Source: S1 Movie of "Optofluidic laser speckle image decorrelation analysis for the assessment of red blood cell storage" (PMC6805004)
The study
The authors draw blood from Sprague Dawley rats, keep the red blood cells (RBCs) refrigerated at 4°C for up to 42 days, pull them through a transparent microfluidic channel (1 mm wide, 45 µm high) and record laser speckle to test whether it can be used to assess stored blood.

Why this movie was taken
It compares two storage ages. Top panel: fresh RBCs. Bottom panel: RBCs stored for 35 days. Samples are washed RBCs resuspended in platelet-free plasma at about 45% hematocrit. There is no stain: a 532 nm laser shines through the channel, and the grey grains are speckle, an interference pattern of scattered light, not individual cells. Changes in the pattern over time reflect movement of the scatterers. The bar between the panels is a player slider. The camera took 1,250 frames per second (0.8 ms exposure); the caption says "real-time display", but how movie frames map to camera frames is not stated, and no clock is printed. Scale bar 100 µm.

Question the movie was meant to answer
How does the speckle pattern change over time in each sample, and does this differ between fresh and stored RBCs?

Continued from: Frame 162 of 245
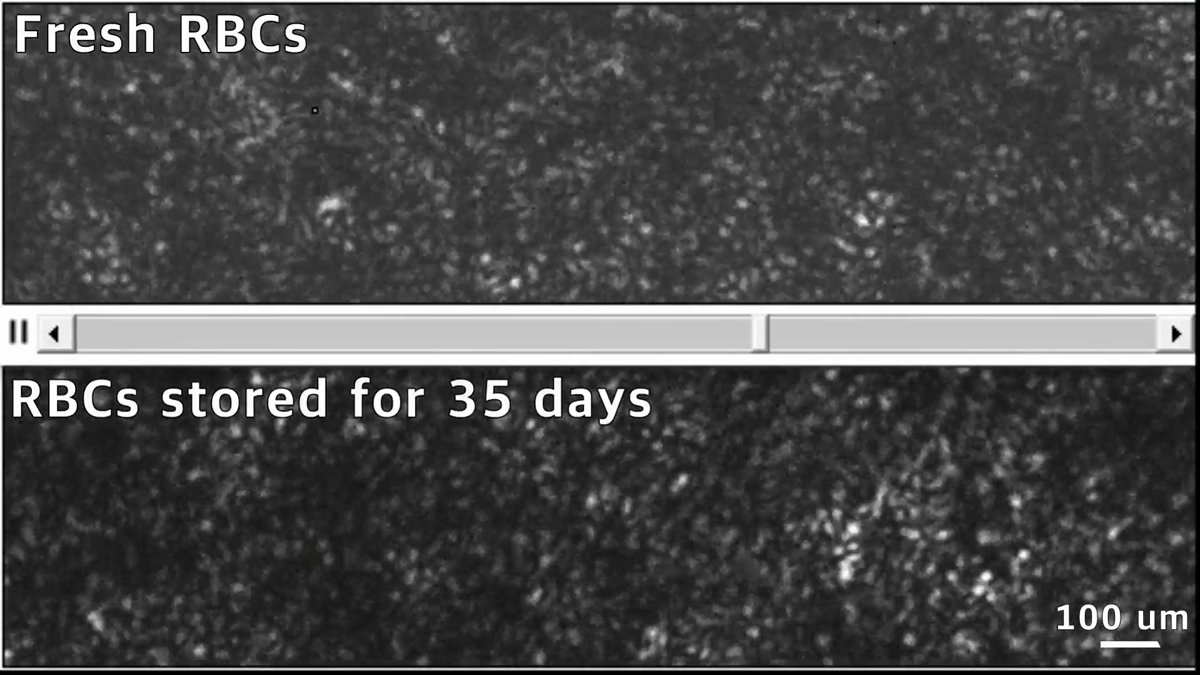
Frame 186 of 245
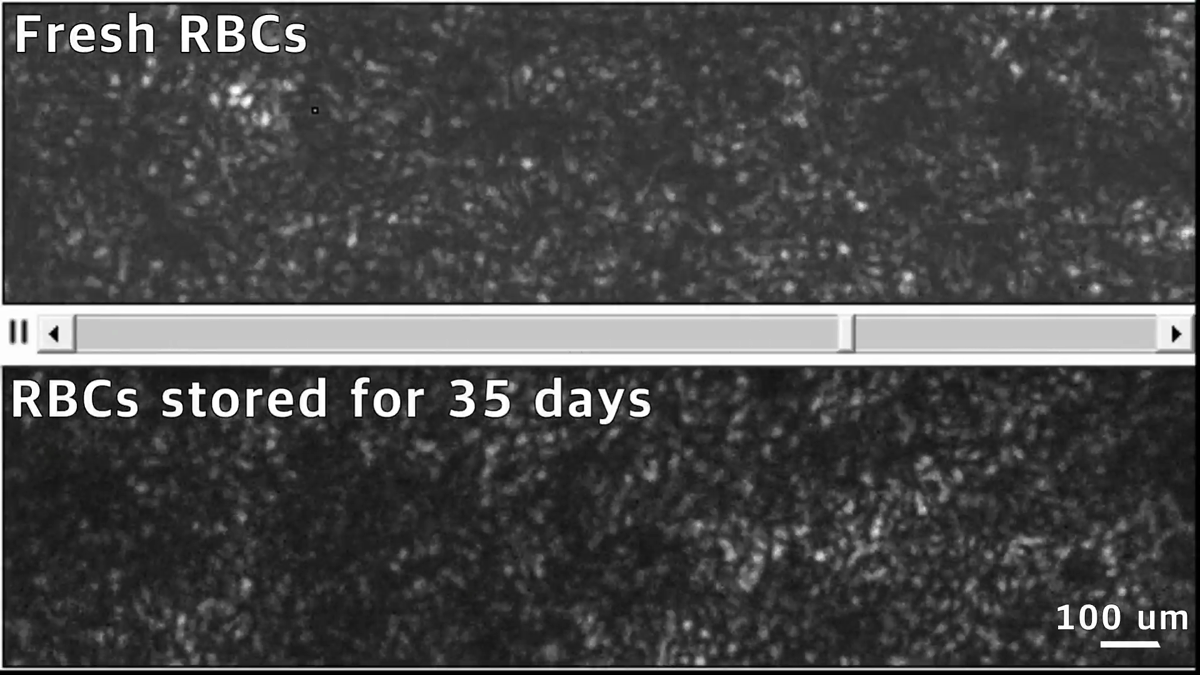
The stored cells go on rearranging, and along a few light paths the arrangement lasts through several images. The compact group in their brightest region is remade by frame 166, and some of its grains carry over to 170, but slanted bars have replaced it by 174. A bright grain nearby then holds almost the same place from 174 to 182, three updates, and is gone or very faint by 186. Cells there probably shifted or tilted little, perhaps within an aggregate, though among so many grains a few should last this long by chance, because nearly a tenth of the stored pattern survives three updates on average.

The fresh cells also show memory: three isolated grains at 166 are still recognisable, though weaker, at 170, one update later, while a new one appears elsewhere, and all have gone by 174. Here the fresh survivors last one update where stored ones can last several, with eight updates in each sample.

By 186 the stored bright region is somewhat dimmer and more spread out, but within the range it has already covered in earlier frames, so ordinary fluctuation of the speckle is enough to explain it. Flow, aggregation and stiffness remain inseparable.

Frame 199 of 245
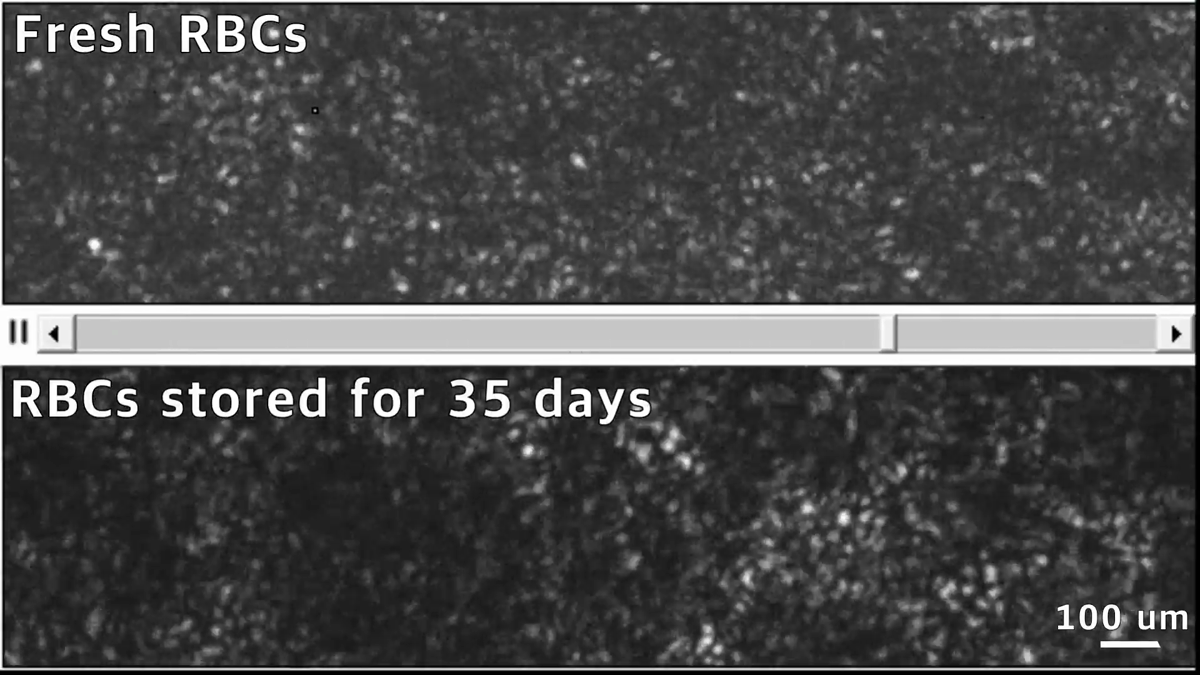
The stored cells are again rearranging in overlapping steps. A forked cluster in their brightest region stays recognisable from frame 186 to 190, two updates, as new grains brighten beside it, then gives way to a different arrangement by 193. A lone grain outside that region lasts from 193 to 197 and is replaced by a brighter group at about the same place at 199. Another group nearby partly survives from 197 to 199. With little visible travel, this suggests that cells along those light paths shifted or tilted only a little, perhaps within aggregates.

The fresh cells retain part of one bright group from 186 to 190 and lose it by 193; the patterns at 195 and 199 are largely new. The whole-panel measure says the same: about a quarter of the fresh pattern and more than half of the stored one pass to each next image, at equal spacing in both samples.

The stored bright region regains contrast by 199, so its dimming at 186 was ordinary fluctuation over fixed, uneven illumination. Flow, aggregation and stiffness remain inseparable.

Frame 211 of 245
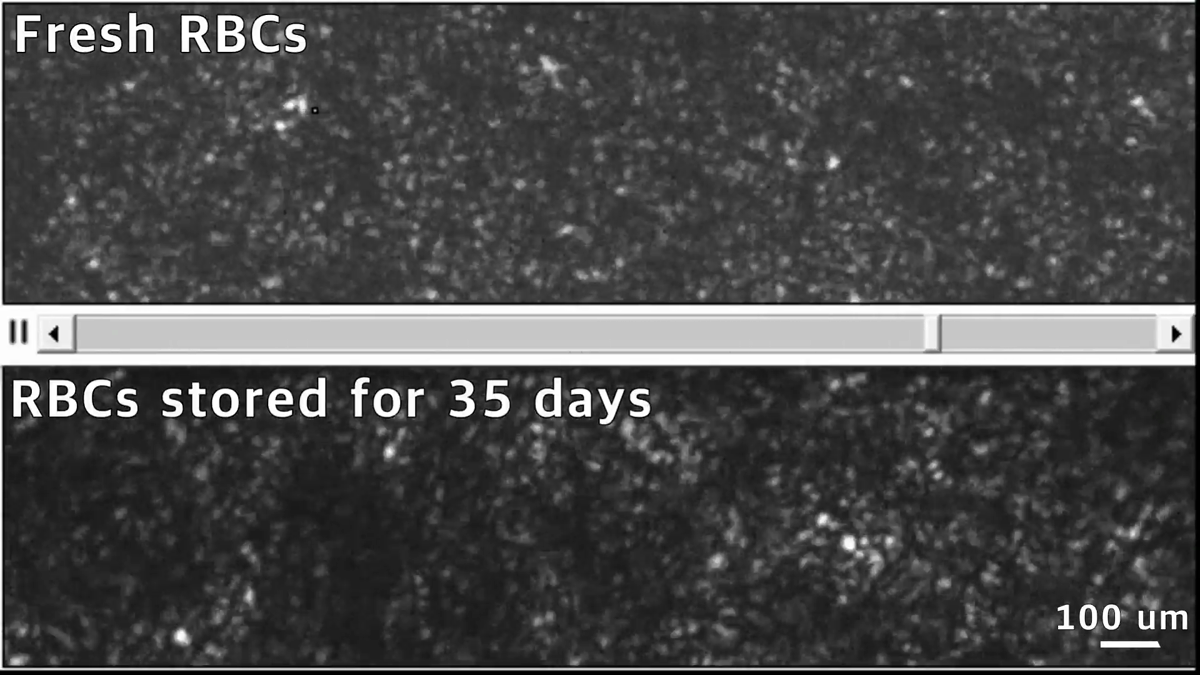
The stored cells keep some of their arrangement through every update here. A bright pair in their strongest region and a diagonal chain beside it survive from frame 199 to 203. By 205 the pair has been replaced by a row of grains, while a dimmer part of the chain remains. That row is largely remade at 209, but a new pair then persists to 211 as one grain brightens, and a lone grain far from it also persists. Cells along these light paths probably shifted or tilted only slightly.

The fresh cells lose most detail at 201, 205 and 207, yet two bright groups formed at 207 are still recognisable, though reshaped, at 211, one update later.

Each sample updates four times, and the comparison is clear: the stored pattern after two updates has lost about as much as the fresh pattern after one. That twofold stretch in time is close to the twofold difference in advance speed between fresh and stored suspensions in the companion movie, so slower flow alone could account for it. Stiffness and aggregation could act through the flow or add to it, and cannot be told apart here.

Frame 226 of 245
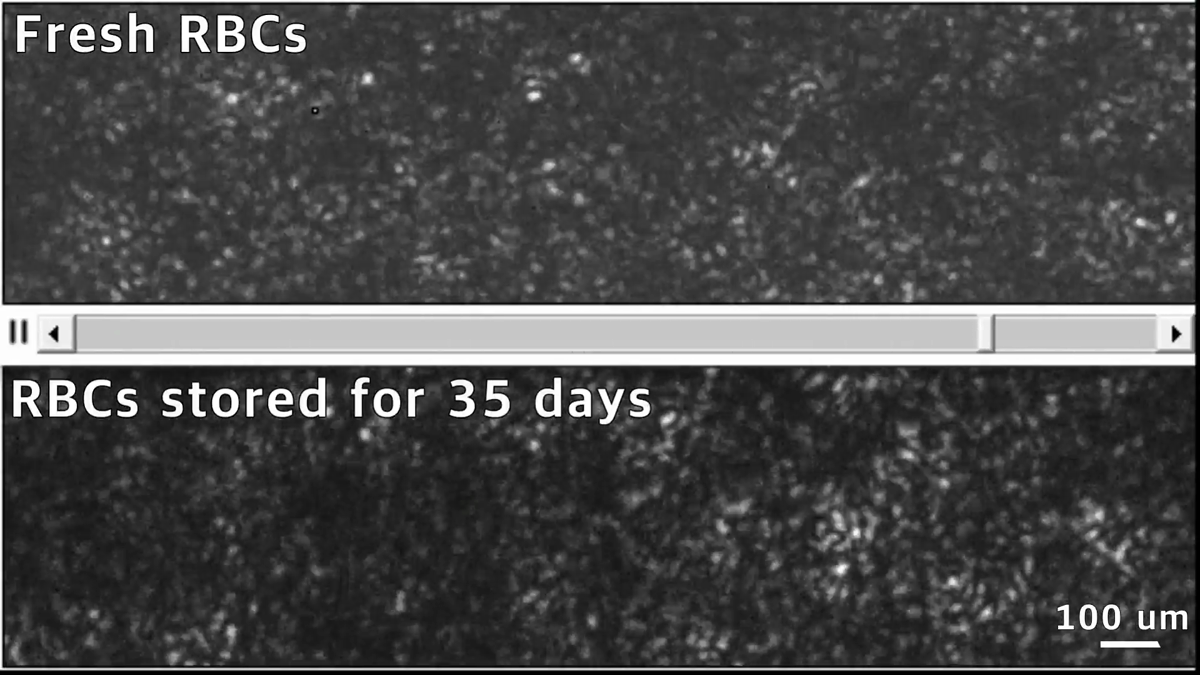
The stored cells are still rearranging in small steps along some light paths while others turn over. In their strongest region, the brightest grain has been reshaped by frame 216, then holds almost the same place through 221 as its neighbours change. A grain nearer the channel-image edge also lasts from 219 to 223. By 226 the strongest region holds a looser cluster, with one lower grain carried over from 223. Cells along these paths probably shifted or tilted only slightly, perhaps within aggregates.

The fresh cells lose nearly all recognisable detail at 223 and again at 226, but two bright groups partly survive from 211 to 213, and a small bright group seems to persist from 216 to 219. Each of these survives one update.

Each sample updates five times here, and at every update the stored pattern keeps at least twice the fraction that the fresh one does. The difference looks uneven only when single grains are followed. Both patterns still shift slightly along the channel in their common direction, so the cells remain in flow. Stiffness, aggregation and slower flow would all lengthen the memory.

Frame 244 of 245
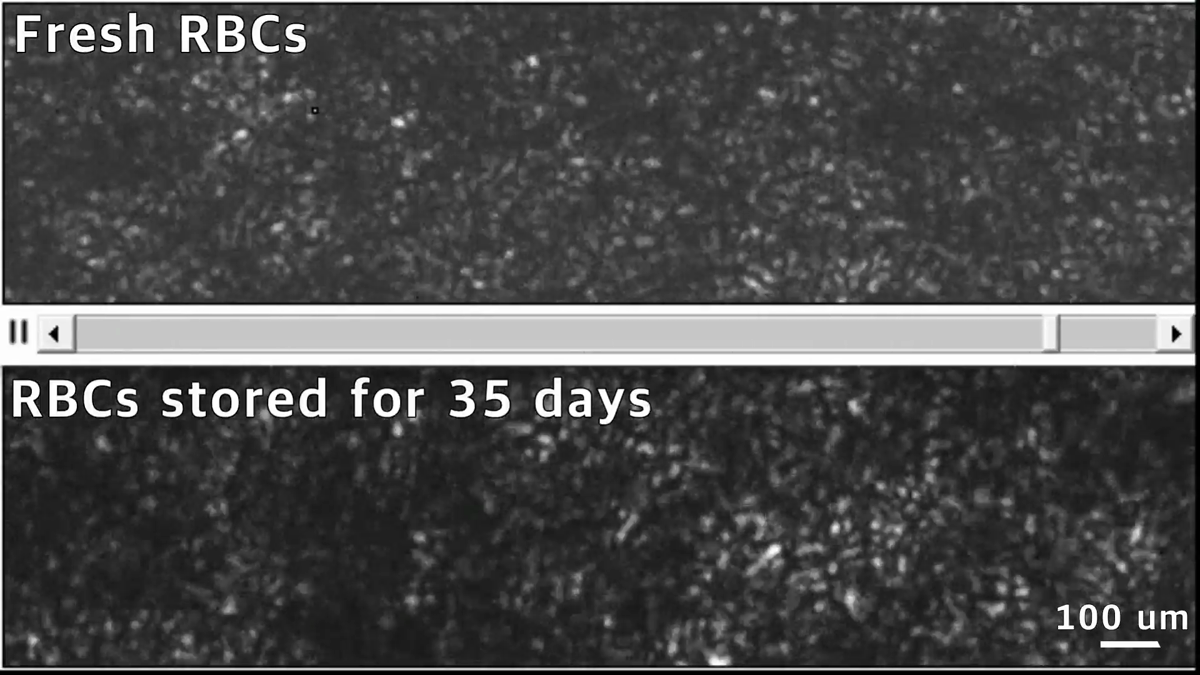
The stored cells are still rearranging as the movie ends, with some light paths keeping their arrangement through several images. In their strongest region, a row of grains formed by frame 232 stays recognisable, though weakening, to 238 and is gone by 241. A slanted bar below it lasts from 235 to 238. Farther out, one grain holds nearly the same place from 238 to 244, and another brightens from 241 to 244. Cells there probably shifted or tilted only slightly.

The fresh cells lose most detail at 232, 235 and 244, but one bright grain seems to survive from 226 to 229, and a small pair survives, dimmer, from 238 to 241.

Over the whole movie the stored cells hold their speckle about twice as long: the correlation between neighbouring images averages 0.59 against 0.27 in the fresh cells, and the two ranges never overlap. Neither value drifts, so both suspensions were in a steady state. Parts of the two panels with matched brightness variation show the same gap, so stronger contrast does not create it. Storage-stiffened cells, lasting aggregates and slower flow are all possible causes. Slower flow has independent support, since the 35-day suspension advances at about half the fresh speed in the companion movie.

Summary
Each suspension holds several layers of haemoglobin-filled rat red blood cells in plasma. Light crossing them interferes, so cells that move, tumble, bend, or join and leave aggregates reshuffle the speckle. The movie prints no clock. Each image is held for three frames in both panels, giving about 82 images per sample at equal spacing.

Both populations stayed in flow throughout. Between successive images both patterns crept a micrometre or two along the channel in the same direction, then dissolved before travelling far. Turnover was steady from start to end, without pauses, settling or slowdown.

The fresh cells' pattern kept a correlation of about 0.27 after one image and 0.05 after two. The stored cells kept 0.59, then 0.22, then 0.08. Local groups sometimes outlasted this (stored cells at 172–182 and 186–190; fresh cells at 77–80 and 166–170), mostly as chance would allow. Broad bright regions stayed fixed as their grains turned over, consistent with uneven illumination or optics.

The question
Answered for this pair of samples: both patterns decorrelate continually, and the stored cells hold their memory about twice as long. The two ranges never overlap (0.21–0.31 fresh, 0.55–0.65 stored), and regions matched for brightness variation show the same gap.

The movie cannot give times in milliseconds. If neighbouring images are consecutive camera exposures, 0.8 ms apart, the patterns would fade over roughly 0.6 ms (fresh) and 1.3 ms (stored). Nor can it assign a cause. Slower flow is the best-supported candidate: in the companion movie the fresh suspension's edge advances about twice as fast as the 35-day one, if both panels play at the same rate. Speckle lifetime falls as flow speed rises (PMC4850477). Stiffer or aggregated cells might act by slowing the flow, directly, or both. With one sample per age, storage itself is not isolated.

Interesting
1. The memory ratio and the speed ratio are both close to two, so the speckle difference may be largely a flow-speed difference. In a closely similar suction-driven channel, opening a valve to negative pressure starts the flow (PMC6848072), so a more viscous stored suspension would move more slowly. Confidence is moderate. Measure decorrelation at matched, measured flow speeds and with flow stopped, and measure viscosity in plasma and in a non-aggregating buffer.

2. The stored pattern's stronger contrast is largely a display or background effect. The fresh panel sits on a higher uniform grey floor; above the floors, contrast is nearly the same (0.74 and 0.73). Motion blur or altered haemoglobin content is therefore not needed. Confidence is fairly high. Check raw camera images with a cell-free channel as baseline.

3. Grain-scale structure that never changes makes up under 1% of the variation in either sample, so there was no large stationary layer of wall-stuck cells. Confidence is fairly high, though a few adherent cells could be hidden. Focus on the channel wall in bright field after flushing.

